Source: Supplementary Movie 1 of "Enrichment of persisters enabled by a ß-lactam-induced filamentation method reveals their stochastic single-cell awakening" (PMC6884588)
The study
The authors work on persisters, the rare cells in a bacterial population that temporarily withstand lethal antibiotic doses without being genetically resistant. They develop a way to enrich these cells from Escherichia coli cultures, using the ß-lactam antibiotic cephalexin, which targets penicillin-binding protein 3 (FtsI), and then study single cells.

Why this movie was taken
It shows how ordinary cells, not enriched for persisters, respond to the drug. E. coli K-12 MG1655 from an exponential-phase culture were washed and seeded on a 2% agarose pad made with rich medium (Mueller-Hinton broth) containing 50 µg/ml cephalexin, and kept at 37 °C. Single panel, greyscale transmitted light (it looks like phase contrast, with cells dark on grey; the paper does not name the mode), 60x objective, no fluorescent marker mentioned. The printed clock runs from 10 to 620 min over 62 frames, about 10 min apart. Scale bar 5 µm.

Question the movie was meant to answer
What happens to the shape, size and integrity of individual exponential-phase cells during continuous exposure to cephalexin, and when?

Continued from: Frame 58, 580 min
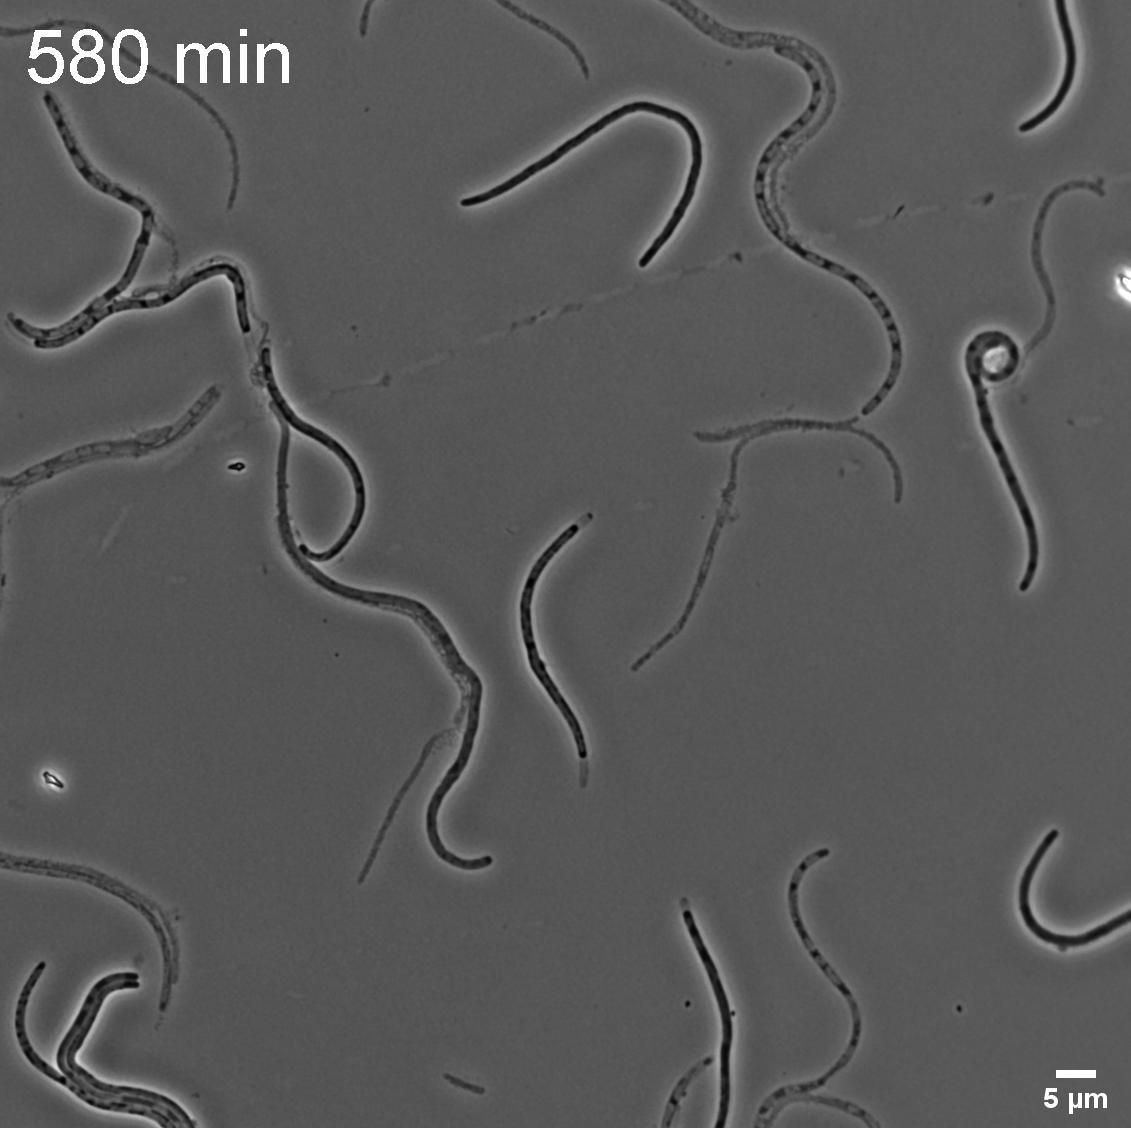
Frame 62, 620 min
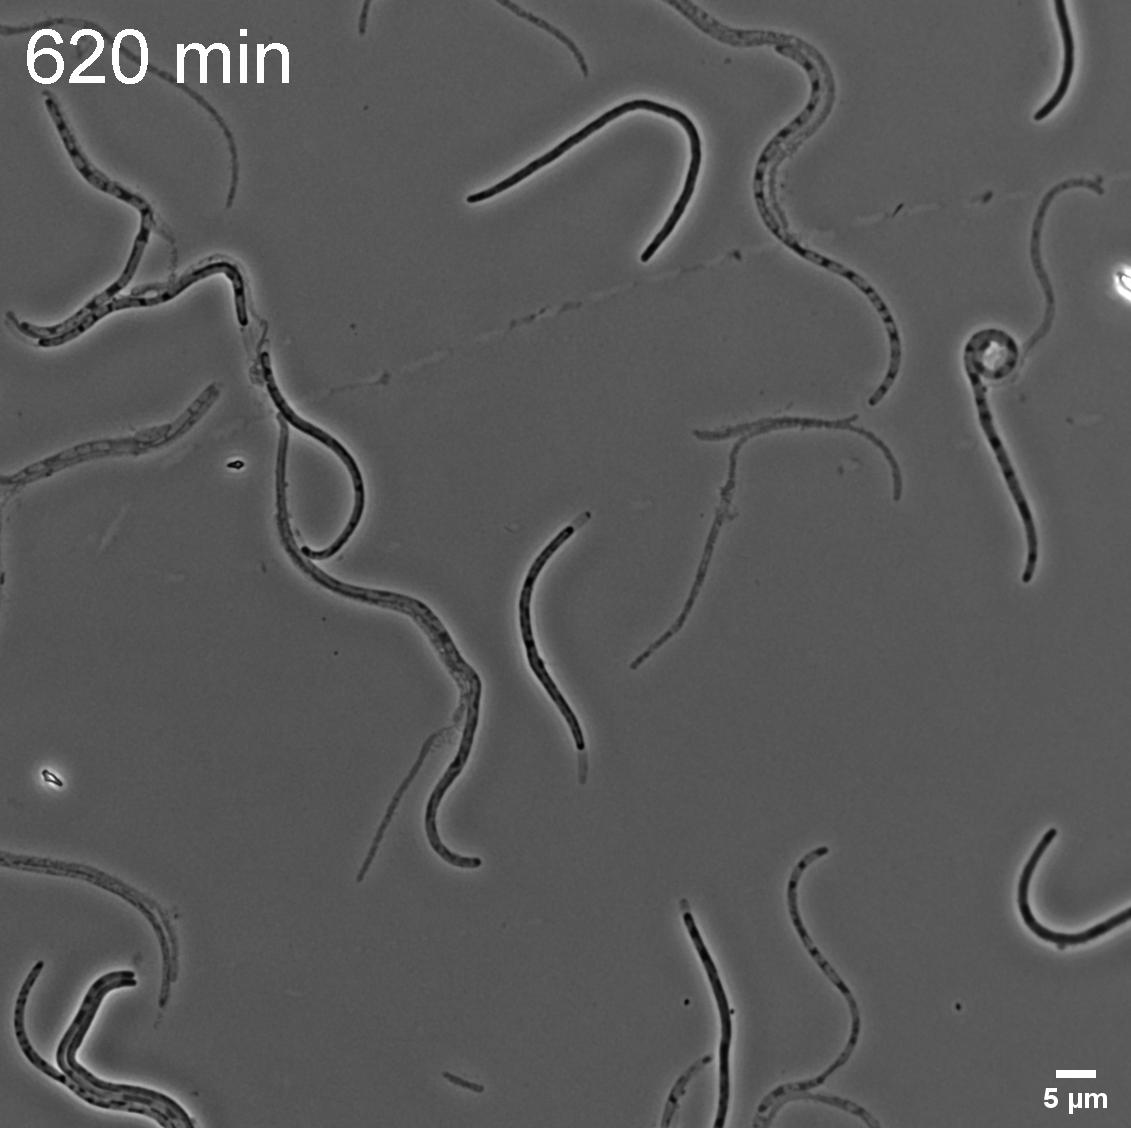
The remaining cells are now contracting rather than growing, and no filament bursts in these last 40 min. The central-bundle filament keeps paling, and its poles draw back another 1.5 µm or so each, consistent with a continuing slow leak. The long S-shaped filament's lower pole recoils about 1.5 µm from the ghost it touched, while the looped filament shortens about 1 µm and becomes more banded. Even the arched filament shortens slightly at both poles while staying dark, so turgor or water content is probably falling before visible cytoplasmic loss. The mid-field cytoplasm retreats further inside its nearly fixed outline.

The top-right pole reverses by about 2 µm, so its earlier advance was not sustained growth.

Overall, these cells filamented without visible division, lysed one by one from about 120 min, then mostly arrested and slowly deteriorated. The hooked filament remains dark and static, but with no drug removal or regrowth test, neither survival nor persistence can be inferred.

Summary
E. coli's peptidoglycan sacculus holds the cell's turgor and is enlarged by side-wall synthesis for elongation and FtsI-dependent septal synthesis for division. Cephalexin is known to block the septal route, and these cells behave accordingly. Rods about 4-7 µm long at 10 min lengthen exponentially (doubling in about 40 min to 100 min) without visible division and at a width near 1 µm, so side-wall synthesis evidently continues.

One short cell became a ghost by 60 min, perhaps already damaged. The first filament, about 40 µm long, emptied between 110 and 120 min, and others followed one by one, some within a frame step and others by slow leakage. Several had local thickenings beforehand, and material later lay outside the wall at those places. Free poles recoiled as turgor was lost.

Elongation diverged from 140 min and had mostly stopped by 210-260 min; one central-bundle filament kept growing until about 420 min, then leaked from 540 min. Other arrested filaments became patchy, shortened or withdrew cytoplasm from their poles. By 620 min a few, including the hooked filament, remained dark, which shows retained contents, not viability.

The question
The movie answers clearly for shape and size: exponential-phase rods become undivided filaments tens of micrometres long, elongating first and mostly arresting by 210-260 min (compare 10, 100 and 210 min). For integrity it answers well for timing: lysis becomes evident from 120 min, is most frequent at about 140-210 min, and continues sporadically, with slow deterioration to 620 min (210, 420 and 620 min). It answers only partly for mechanism and fate. A few rupture points can be placed at thickenings, but most cannot, long cells leave the field, and touching pairs hide junctions. A companion movie shows enriched cells dividing into colonies on a drug-free pad, so such pads support division, but there is no matched untreated exponential control; without washout, survival is untested.

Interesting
1. Lysis tended to occur at local thickenings. The lower arm of the T-shaped group and one partner of the lower-left pair each thickened at one point for 10-20 min or more, then shed material exactly there as they emptied (150, 160 and 180 min). Bulging before lysis is reported for cephalexin elsewhere (PMC7082316, PMC8372035). Yet the mid-field filament kept a thickening about 1.4 µm wide for hours without bursting, and the first filament to lyse showed none. High confidence in the coincidence for those two cells; that thickenings are blocked division sites is a guess. Imaging every few seconds with FtsZ and membrane markers would test it.

2. The central-bundle filament elongated while most others were arrested, in spurts at 250-260 and 310-320 min as its neighbour greyed and emptied. Mechanical release or nutrients from the lysed cell are possible. The elongation is fairly certain, but the cause is a guess from one cell. Laser-lysing neighbours, touching or not, in microchannels with constant medium would separate these explanations, and would also show whether the general arrest reflects local depletion.

3. In the mid-field filament, dark cytoplasm shrank from about 48 to 34 µm, withdrawing from both poles, while the outline shortened much less, resembling plasmolysis with some recoil; other filaments became banded. This could reflect water loss without rupture, or local leakage. High confidence in the retraction, low in its cause. Inner-membrane, periplasmic and DNA labels, propidium iodide and drug washout would test protoplast integrity and recovery.

